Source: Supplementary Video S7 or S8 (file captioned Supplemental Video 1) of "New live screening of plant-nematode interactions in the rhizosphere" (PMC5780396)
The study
The authors build small chambers of transparent artificial soil (Nafion particles in a liquid of matched refractive index) in which plants and free-living nematodes extracted from field soil are kept together, and test ways to image live nematodes around roots.

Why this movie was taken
It is one of the confocal time-lapse sequences of nematode behaviour at high resolution. It shows free-living nematodes among tobacco roots in transparent soil filled with a colloid (Ludox TMA in S7, Percoll in S8). The nematode species is not given. Single panel: a grey transmitted-light-like image with sparse green signal. What the green reports is not stated for this movie; elsewhere in the paper, green with 488 nm excitation is autofluorescence of roots or nematode intestine, or fluorescein taken up by the nematode. Images were recorded continuously with a resonant scanner; 281 frames, frame interval not stated. Scale bar 100 µm.

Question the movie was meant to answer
What does a live nematode do near a root in soil-like conditions, and how well can it and the root be resolved?

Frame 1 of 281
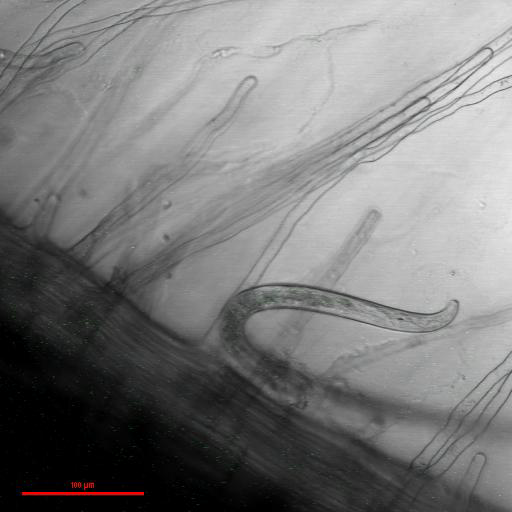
A free-living nematode lies against a tobacco root, within the root hairs. Each hair is a single epidermal cell drawn out by tip growth, which in plants generally increases the surface for water and nutrient uptake; several rounded hair tips are visible here, and the hairs form a loose lattice the animal must move through. Nematodes have only longitudinal body-wall muscles, working against pressurised body fluid and an elastic cuticle. Contracting one side while the other relaxes bends the body, and bends passed along it push against the surroundings to give thrust.

The movie asks what the animal does with these obstacles: crawl, probe, feed or stay put. A single frame cannot show movement, but the worm, about 20 µm wide, is bent into a deep hook. One end curls in the open space between hairs; past the bend, the body fades into a blurred dark band along the root, probably the rest of the animal out of focus. Its smooth outline suggests that it is still turgid. Granular contents with faint green signal fill the mid-body, probably the intestine, whose granules autofluoresce in many nematodes (PMC12610399), although ingested dye is possible. The clearer stretch toward the free end, with one compact dark spot, may hold the pharynx, which would make that end the head, but I would not settle this yet. The thick root blocks too much light to reveal its inner tissues.

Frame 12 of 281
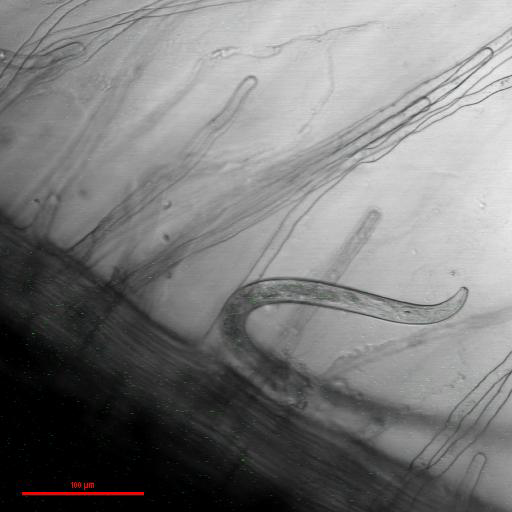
The nematode is alive and repositions its free end, partly by swinging it and partly by a short creep forward. That end swings away from the root by roughly 13 µm, and its curled tip opens into a shallower curve. Most of this happens in the first few frames, then it slows. The arch of the mid-body rises by about 5 µm, while the outer side of the deep bend by the root keeps its place.

The hairs and loose particles stay still, so neither flow nor drift explains the swing. Probably the body-wall muscles inside the tip's curve are relaxing, with cuticle elasticity and internal pressure, or contraction on the opposite side, helping to straighten it. A dark inclusion near that end moves about as far along the body, toward the tip, as it does sideways, roughly 6 µm each way, and the mid-body granules shift forward by a similar amount. The body therefore probably slides slightly through its bend, although no bending wave travels along it. Slow exploratory movement fits, but so does a simple postural shift. The head end remains unsettled, and no feeding is visible.

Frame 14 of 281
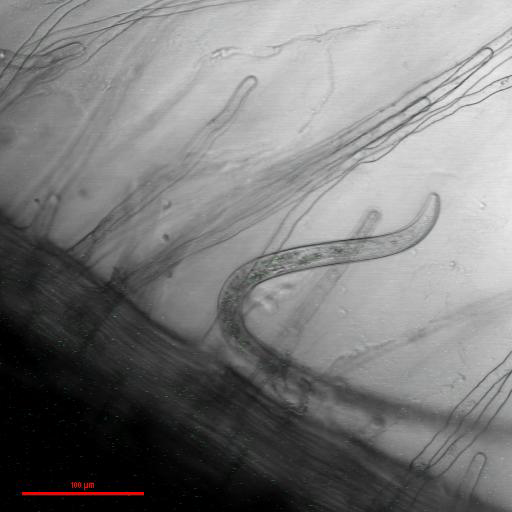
The nematode switches from slow repositioning to a fast sweep, swinging its free end away from the root and out among the hairs. The tip covers roughly 80 µm in two nearly equal steps, against about 13 µm over the previous eleven frames. The body near the root barely shifts, so it acts as an anchor, and the free arm rotates by some 20 to 25 degrees as the deep bend opens. Muscles on the outer side of that bend are probably shortening while those on the inner side relax. The end keeps its opposite curl, so the body is not simply springing straight.

The arm keeps about the same length beyond the bend, which still argues for a sideways sweep rather than crawling. It passes across a blurred hair without displacing it, so the two probably lie at different depths. Exploratory head swinging is the tempting reading, but a tail flick or the start of a locomotor bend would look similar.

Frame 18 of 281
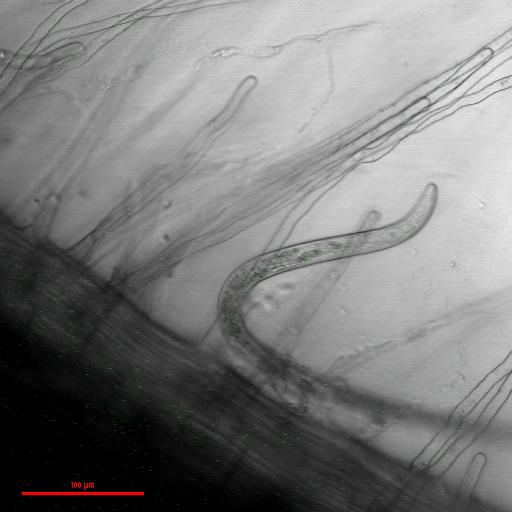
The nematode ends its fast sweep and holds the new posture. Its free end moves only about 8 to 9 µm further from the root, most of it in the first frame, and then nearly stops. At this size viscous drag overwhelms inertia, so the worm cannot coast. The stop therefore means that bending forces have come close to balance, probably muscle tension against cuticle stiffness and internal pressure, although resistance from the surroundings may contribute.

The small final rise is shared along the free arm, while the deep bend stays anchored by the root and the end keeps its opposite curve. A dark granule in the arm shifts sideways with the body and hardly along it, so this is still not crawling. A swing followed by a pause fits exploration, but does not demonstrate it. Granules reach well into the clearer terminal stretch and no pharyngeal bulb is resolved, so calling that end the head remains a guess.

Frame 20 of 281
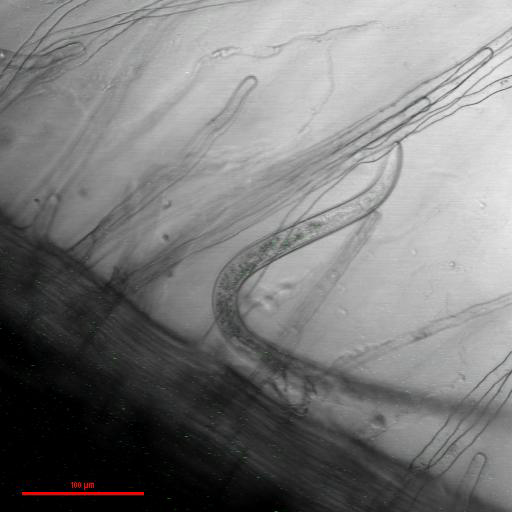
The nematode ends its pause from behind: its rear body swings first, and the free end follows with a second fast sweep. In the first of these movements the blurred band along the root swings about 6 to 12 µm away from the root within one frame, more with distance from the bend, while the tip barely moves. In the next frame the tip covers about 45 µm and reaches the edge of a root-hair bundle. Because the band swings with the animal, it is probably the rest of the worm's body, out of focus.

The tip and a dark granule in the arm both turn by about 14 degrees around the bend, at nearly constant distance from it. The arm therefore pivots almost as a unit, keeping its end curl, probably because muscle tension shifts between the two sides of the bend. The bend itself bulges outward by only some 5 µm.

Most hairs keep their places, but one slender hair-like process beside the rear body shifts by about 3 µm and sharpens during the sweep, so the worm is probably pushing or releasing it. The tip likely touches the bundle, though overlap at different depths could look similar. Sweep, pause and sweep again suit probing, without proving it.

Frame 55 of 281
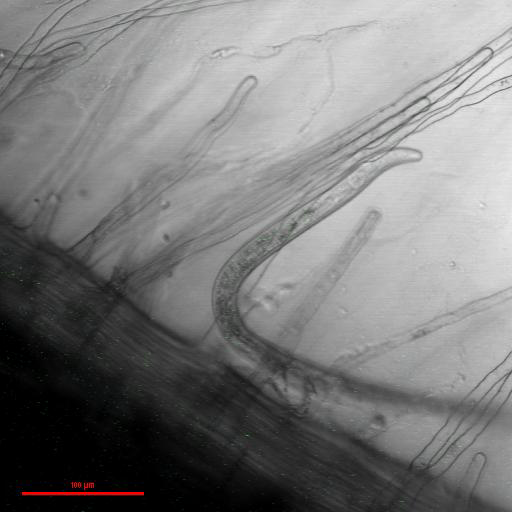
The nematode slowly reverses the bend at its free end, so the fast sweeping has given way to local steering. For roughly the first twelve frames the tip stays almost fixed beside the hair bundle while the stretch behind it straightens, which suggests a light contact acting as a pivot. The tip then swings clear and ends curled the opposite way, about 21 µm from its start, slowing toward the end. Meanwhile the arm moves up alongside the bundle and the deep bend stays anchored. Muscles on the newly concave side are probably shortening as the opposite ones relax.

A rounded body now resolves some 60 µm behind the tip, just ahead of the dense granules. It is probably a pharyngeal bulb, so the free end is likely the head, which my earlier notes left open. In C. elegans, the head can bend independently of the body, as this end does. The bulb moves about 20 µm sideways with hardly any advance, so this is probably probing, not crawling; no feeding is visible.

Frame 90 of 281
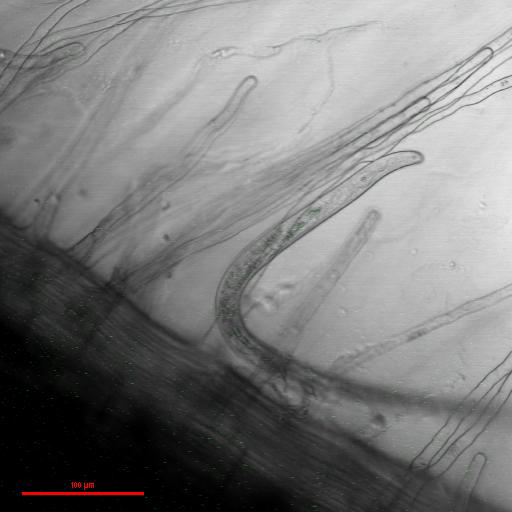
The nematode stops sweeping and holds almost the same hooked posture, its arm lying along the hair bundle and its free end keeping the new curl, but it slides forward very slightly. Between about frames 60 and 80, the rounded body and the intestinal granule patches move together by about 5 µm toward the free end, then stop; the tip shifts by less than 3 µm. Because they move together, a small slide of the body is likelier than gut transport alone, and a tilt of the end, whose outline sharpens, could hide part of the tip's advance. The remaining stillness probably reflects steady muscle tension balanced by cuticle stiffness and internal pressure, perhaps helped by support from the hairs.

The rounded body also changes look: a compact dark centre appears inside the pale ring, then remains as the ring fades, probably as it moves through focus. A pharyngeal bulb with a central valve would look like this. In aphelenchid nematodes the median bulb is rounded to squarish with central valve plates, and the intestine begins close behind it (PMC11206008). A small dark mark also appears some 7 µm behind the tip. Together these favour the free end being the head, without identifying the animal. No feeding is visible.

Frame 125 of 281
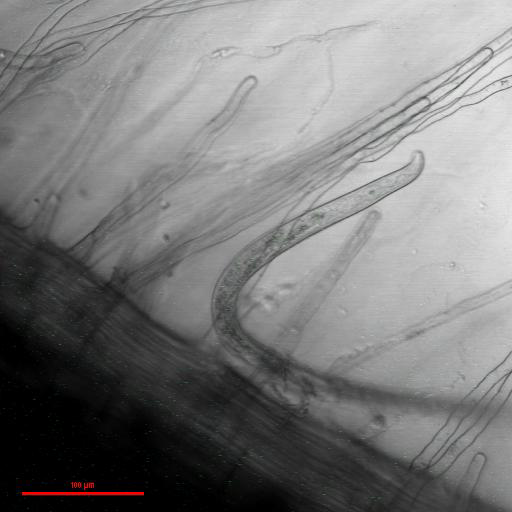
The nematode breaks its hold and reverses the bend at its free end again, so the earlier stillness was a pause. The posture barely changes for about the first fifteen frames. The end then straightens and curls toward the hair bundle, fastest in the middle of the interval, while the arm behind it moves away from the hairs. These opposed motions nearly cancel at the tip, which ends only about 6 µm from its start, although the dark centre of the bulb-like body shifts roughly 14 µm. Muscles on opposite sides of neighbouring body stretches are probably shortening, producing an S-shape.

The bulb's dark centre keeps nearly the same distance from the tip and from the anchored bend, so this is local steering rather than crawling, and the constant spacing suits a fixed organ. The hairs scarcely move as the arm leaves, suggesting they carried little of its load and weakening my earlier idea of support. Repeated reversals fit head probing; a flexing tail is less likely but not excluded. No feeding is visible.

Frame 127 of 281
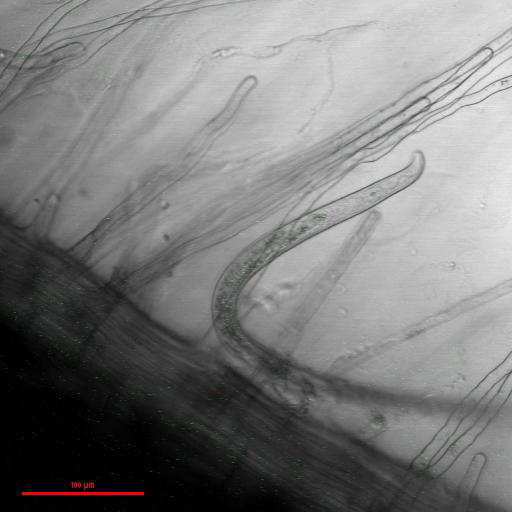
The nematode keeps drifting slowly in its S-shaped posture rather than stopping. Over these two frames the arm moves a further 1 to 2 µm away from the hair bundle, at much the same slow rate as in the frames just before, while the tip shifts by about 1 µm and the bend by the root keeps its place. The steering bend has therefore neither ended nor grown into a sweep or crawling wave. Muscle tension is probably still changing gradually against cuticle stiffness and internal pressure.

The granular patches and the dark centre of the bulb-like body shift with the body outline, and none moves measurably toward the tip, so there is no sign of gut transport. Fine pale contours show between the bulb and the tip. They could belong to the front of the pharynx, but they are not distinct enough to trace, so the free end is probably, not certainly, the head.

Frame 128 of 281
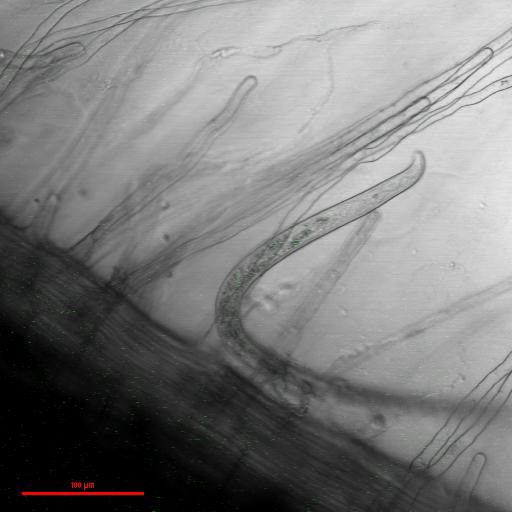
The nematode's slow drift speeds up into a small jerk, and this time it recruits the deep bend that has mostly acted as an anchor. The outer side of the bend moves about 3 µm into the hook in a single frame, and its inner side slightly less. The dark centre of the bulb-like body shifts about 3 µm, mostly sideways and away from the hair bundle, while the tip stays in place. The arm now meets or overlaps the tip of the nearby short hair, which does not visibly yield. Muscle tension is probably shifting along the mid-body; whether a larger bend will follow is unclear.

The granular patch nearest the clearer end moves with the body and makes no separate advance toward the tip, so gut transport is not supported. Farther back, the granules look sparser and more clearly grouped, with the green signal still among them. A slight roll or depth shift explains this more easily than real loss or flow of gut contents.

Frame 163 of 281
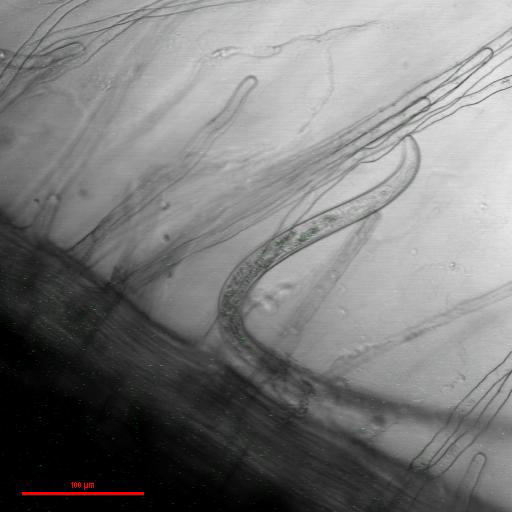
The nematode deepens the curl of its free end until the tip reaches the edge of the hair bundle, so the small movement of my last note continued as steering rather than a large bend at the anchor. The tip travels about 15 µm, mostly mid-interval, then slows. Muscles on the concave side, facing the bundle, are probably shortening while the opposite ones lengthen. The bundle does not visibly yield, so contact is light, or the two only overlap in depth.

Steering is no longer the whole story. The granular patches and the dark centre of the bulb-like body all move about 6 to 7 µm along the arm toward the free end. Meanwhile the blurred rear body swings toward the root, by roughly 10 µm far from the bend and less near it. The slender process beside it also shifts by 2 to 3 µm, while other hairs stay still. Because gut and bulb move together, the animal is probably creeping slightly toward its free end, although a roll or unbending could mimic part of this. No feeding is visible, and the free end is probably the head.

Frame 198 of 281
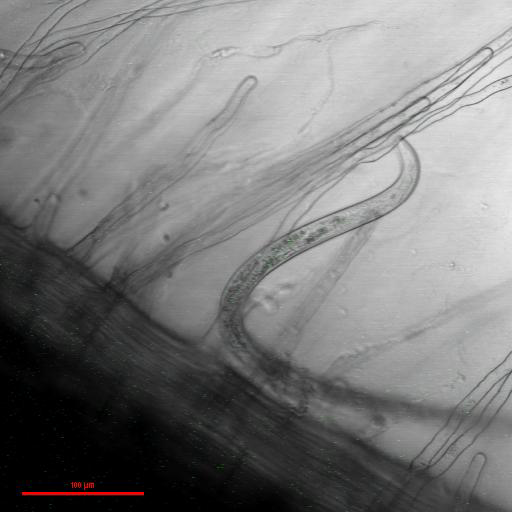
The nematode advances slightly toward its free end, then holds, supporting the creep suggested in my last note. After a short pause, the small dark granule and the granular patches move together by about 7 to 8 µm along the arm, while the tip advances about 6 µm into the edge of the hair bundle. All then nearly stop for the second half of the interval. The outer curve near the tip and the deep bend by the root barely change place, so the body seems to slide through its bends rather than pivot. Muscle contraction probably shifts along the body to keep those bends in place, with some purchase from the surroundings. The arm also sags a few micrometres across the short hair, so some steering continues.

Because tip and contents move by similar amounts, gut transport alone is a poor explanation, though a slight roll could contribute. The bundle does not visibly bend, so firm pushing is unsupported. If the free end is the head, as seems likely, this is a short forward move. No feeding is visible.

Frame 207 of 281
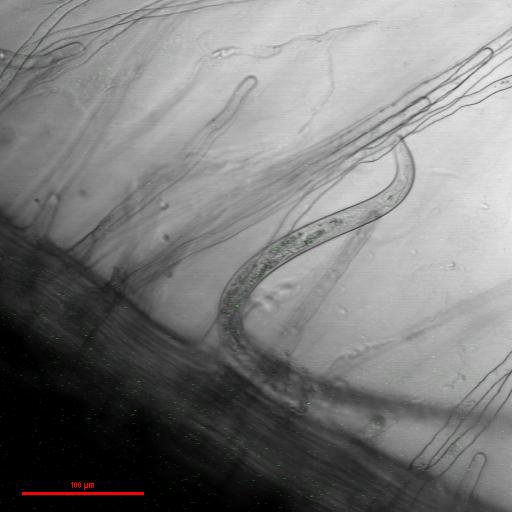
The nematode partly undoes its last advance. It flattens the curl of its free end and draws that stretch slightly back toward the root, while the tip stays within about 2 µm of its place at the hair bundle. The outside of the curl moves inward by about 4 µm, in small steady steps rather than a sweep, and the granular patches and small dark granule shift about 2 to 3 µm toward the deep bend, which holds its place.

With the tip nearly fixed, a shallower curve needs less body length between tip and bend, so the arm probably slides back a little as muscles inside the curl relax or those outside it shorten. The backward shift shows that the earlier creep was not the start of sustained crawling. A slight roll could contribute. The hairs do not visibly move, so strong pulling on them is unsupported. The green signal varies from frame to frame without a trend, so it says nothing about gut activity. No feeding is visible.

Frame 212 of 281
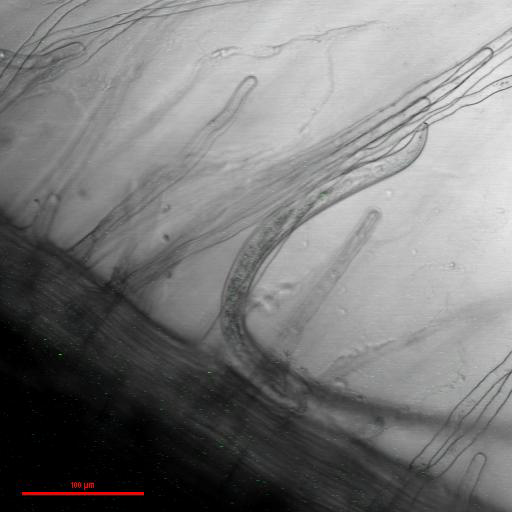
The nematode turns its slow withdrawal into a clear pull-back and then a third fast sweep, which lays its free arm along the hair bundle. Over two frames the granules and the dark centre of the bulb-like body move about 7 to 8 µm back toward the deep bend while the tip stays at the bundle, so the curl flattens by about 9 µm. The rear body swings a few micrometres away from the root. Then, within one frame, the arm swings roughly 25 µm toward the hairs, the curl straightens and the tip moves about 25 µm along the bundle. After a brief hold, the end curls back into the bundle's edge.

At the sweep the rear body swings back toward the root by about 6 to 9 µm, and further as the end re-curls. The hook therefore opens on both sides of the bend, probably as muscles along its outer side shorten. Because the pull-back loaded the curl against a nearly fixed tip, sudden slipping free may also have released elastic energy stored in the cuticle; a fresh contraction alone could look the same.

The short hair's tip, now uncovered, stays put, so it carried little load. The slender process near the rear body does shift, by about 3 µm, and blurs, so the worm probably disturbs it.

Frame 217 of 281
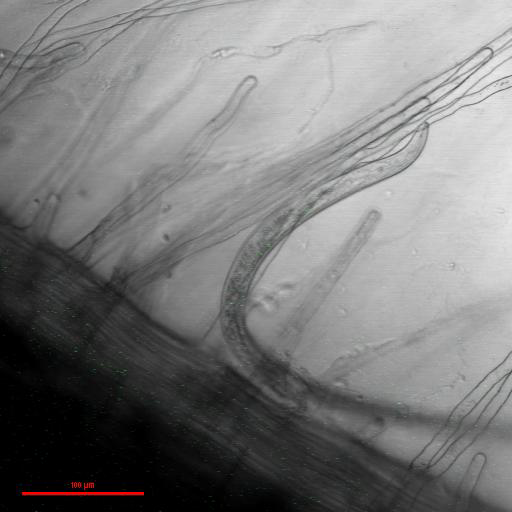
The nematode holds the posture it reached after its third sweep, so once again a rapid swing gives way to a pause. Its tip stays at the edge of the hair bundle with the end still curled toward it, and the arm and the deep bend by the root keep their places to within about 1 to 2 µm. The granular patches in the arm barely shift along the body, so there is no measurable creep or gut transport.

The arm neither springs back nor drifts onward, so the forces on it are close to balance, probably body-wall muscle tension against cuticle stiffness and internal pressure. Light contact with the hairs may help, but they do not visibly bend, and the hold alone cannot show whether released elastic energy or fresh contraction drove the sweep. The repeated sweep-and-pause pattern fits probing without proving it. A small dark mark again shows just behind the tip, as expected if this end is the head. No feeding is visible.

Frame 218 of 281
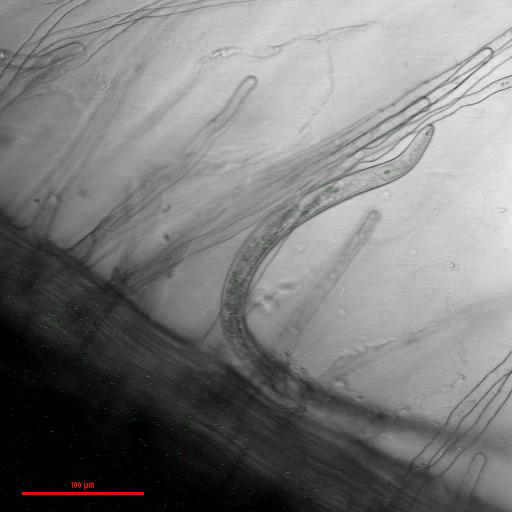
The nematode breaks its hold with its largest movement behind the deep bend, as it did just before its second sweep. The blurred rear body swings toward the root within one frame, by about 3 µm near the bend and up to 13 µm farther along, while the neighbouring hairs stay still. This strengthens the reading that the band is the rest of the body. The deep bend keeps its place, so the rear part pivots about it and the hook opens slightly, probably as muscles on the bend's outer side shorten and those inside relax.

The free end also moves, peeling about 5 µm away from the hair bundle as its curl straightens. The dark centre of the bulb-like body shifts about 6 µm, partly toward the tip, keeping its distance from it. Granules farther back move sideways by about 2 to 3 µm, with no forward shift, so the whole arm does not slide. Both ends moving together could start a locomotor bend, but one frame cannot show a travelling wave. The sharper outline of the free end, with a dark mark close behind the tip, suggests some roll or depth change.

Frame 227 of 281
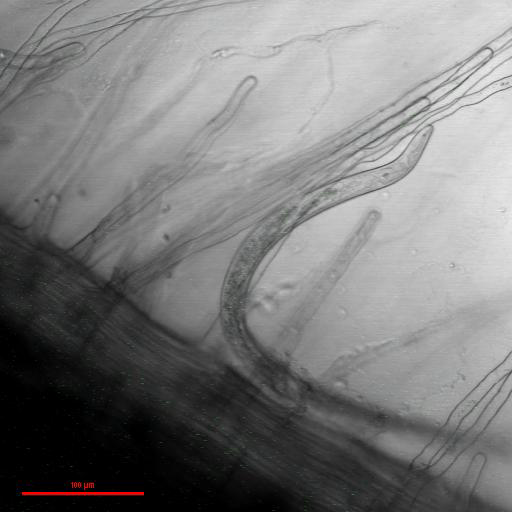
The nematode holds its new posture again, so the joint movement of both ends in my last note did not develop into a locomotor wave. The blurred rear part of the body stays in its shifted position along the root, the deep bend keeps its place, and the tip remains beside the hair bundle to within about 1 µm. A crawling animal would have carried its bends along the body or slid through them, and neither happens here.

The only movement is a slow settling of the free arm. The dark granule behind the tip eases about 2 to 3 µm, mostly sideways and away from the hairs, and the curl near the tip deepens very slightly. Probably muscle tension on its concave side rises a little while the rest of the body stays near force balance, although a small roll could look similar. The granular patches barely move along the body, so gut transport is unsupported. The dark mark stays visible close behind the tip, and the bulb-like body about 55 µm behind it, which suits a head. No feeding is visible.

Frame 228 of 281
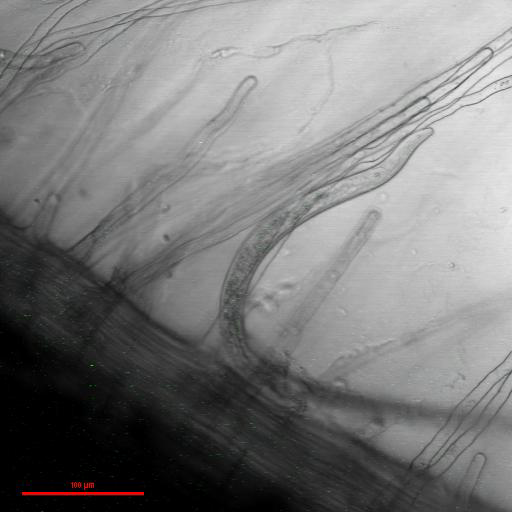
The nematode breaks its hold by moving both ends at once, and this largely reverses the rear swing I described at frame 218. The blurred rear body swings away from the root by about 8 µm near the bend and perhaps 16 µm farther along. The hairs stay still, and a dark deposit beside the root keeps its place as the body moves off it. The deep bend barely shifts, so the hook closes slightly, probably as muscles inside the bend shorten and those outside lengthen.

Meanwhile the free end flattens its curl against the hair bundle while the tip stays within a few micrometres. The granule behind it, if it is the same one, moves about 8 µm back toward the bend. A small backward slide is plausible, but the granule's paler look suggests roll or depth change too. Back-and-forth swinging argues against a steady crawling wave. The tip now looks tapered, weakening bluntness as a clue to the head.

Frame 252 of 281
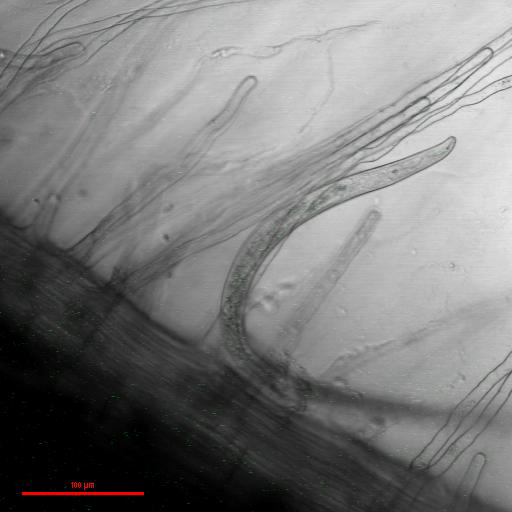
The nematode holds its posture for about twelve frames, then advances toward its free end in a few abrupt jumps and pauses again. The first jump takes a single frame: the tip swings about 18 µm forward and away from the hair bundle, a fourth fast sweep, while the bulb-like body and front granules move about 7 µm toward the free end. Smaller jumps follow over the next seven frames, and the end curls back toward the bundle, so the animal steers while moving. In all, tip, bulb and front granules advance about 13 to 18 µm, while the deep bend keeps its place. The body therefore probably slides through the bend, with muscle contraction shifting along it and some purchase on the surroundings. Because tip and contents travel together, gut transport alone cannot explain this.

Once the end is sharp, a thin dark line runs from the tip to a dark knob about 10 µm behind it. It resembles a short stylet, the mouth spear that some soil nematodes use to pierce cells; one fungal feeder of similar width has an 8 µm stylet with rounded knobs and a valved median bulb (PMC11868796). With the bulb about 55 µm behind the tip, the free end is very probably the head. No thrust of the spear or feeding is visible.

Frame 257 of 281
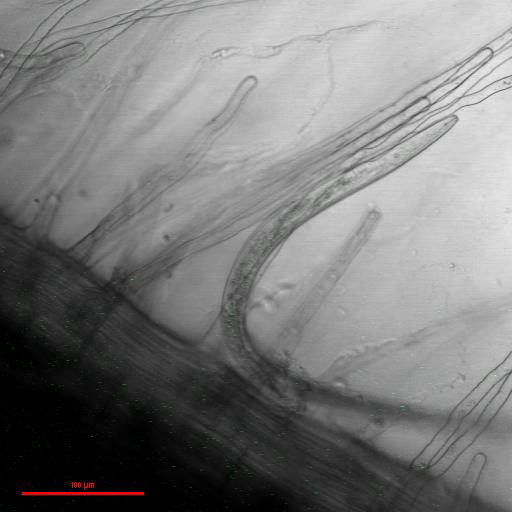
The nematode's pause ends at once with its rear body, and four frames later its free end sweeps back alongside the root-hair bundle. In the first frame the blurred rear swings toward the root, by about 3 µm near the bend and up to 11 µm farther out, while the front granules and bulb-like body shift about 3 to 4 µm toward the tip. The rear then eases more than halfway back over the next three frames. Only then does the arm sweep, in a single frame: about 6 µm at the front granular patch, 15 µm at the bulb's dark centre and 17 µm at the tip. The arm pivots about its base near the hairs while the deep bend and rear body hardly move.

The end curl straightens too, probably as muscles on the concave, bundle-facing side relax there while those nearer the arm's base shorten. The tip was clear of the hairs beforehand, so release from a pinned tip is unlikely here, and a fresh shift in muscle tension fits better. Distances between granules and tip change little, so the sweep itself is not crawling. The dark mark behind the tip turns fainter but keeps its place, as a fixed mouthpart would. No feeding is visible.

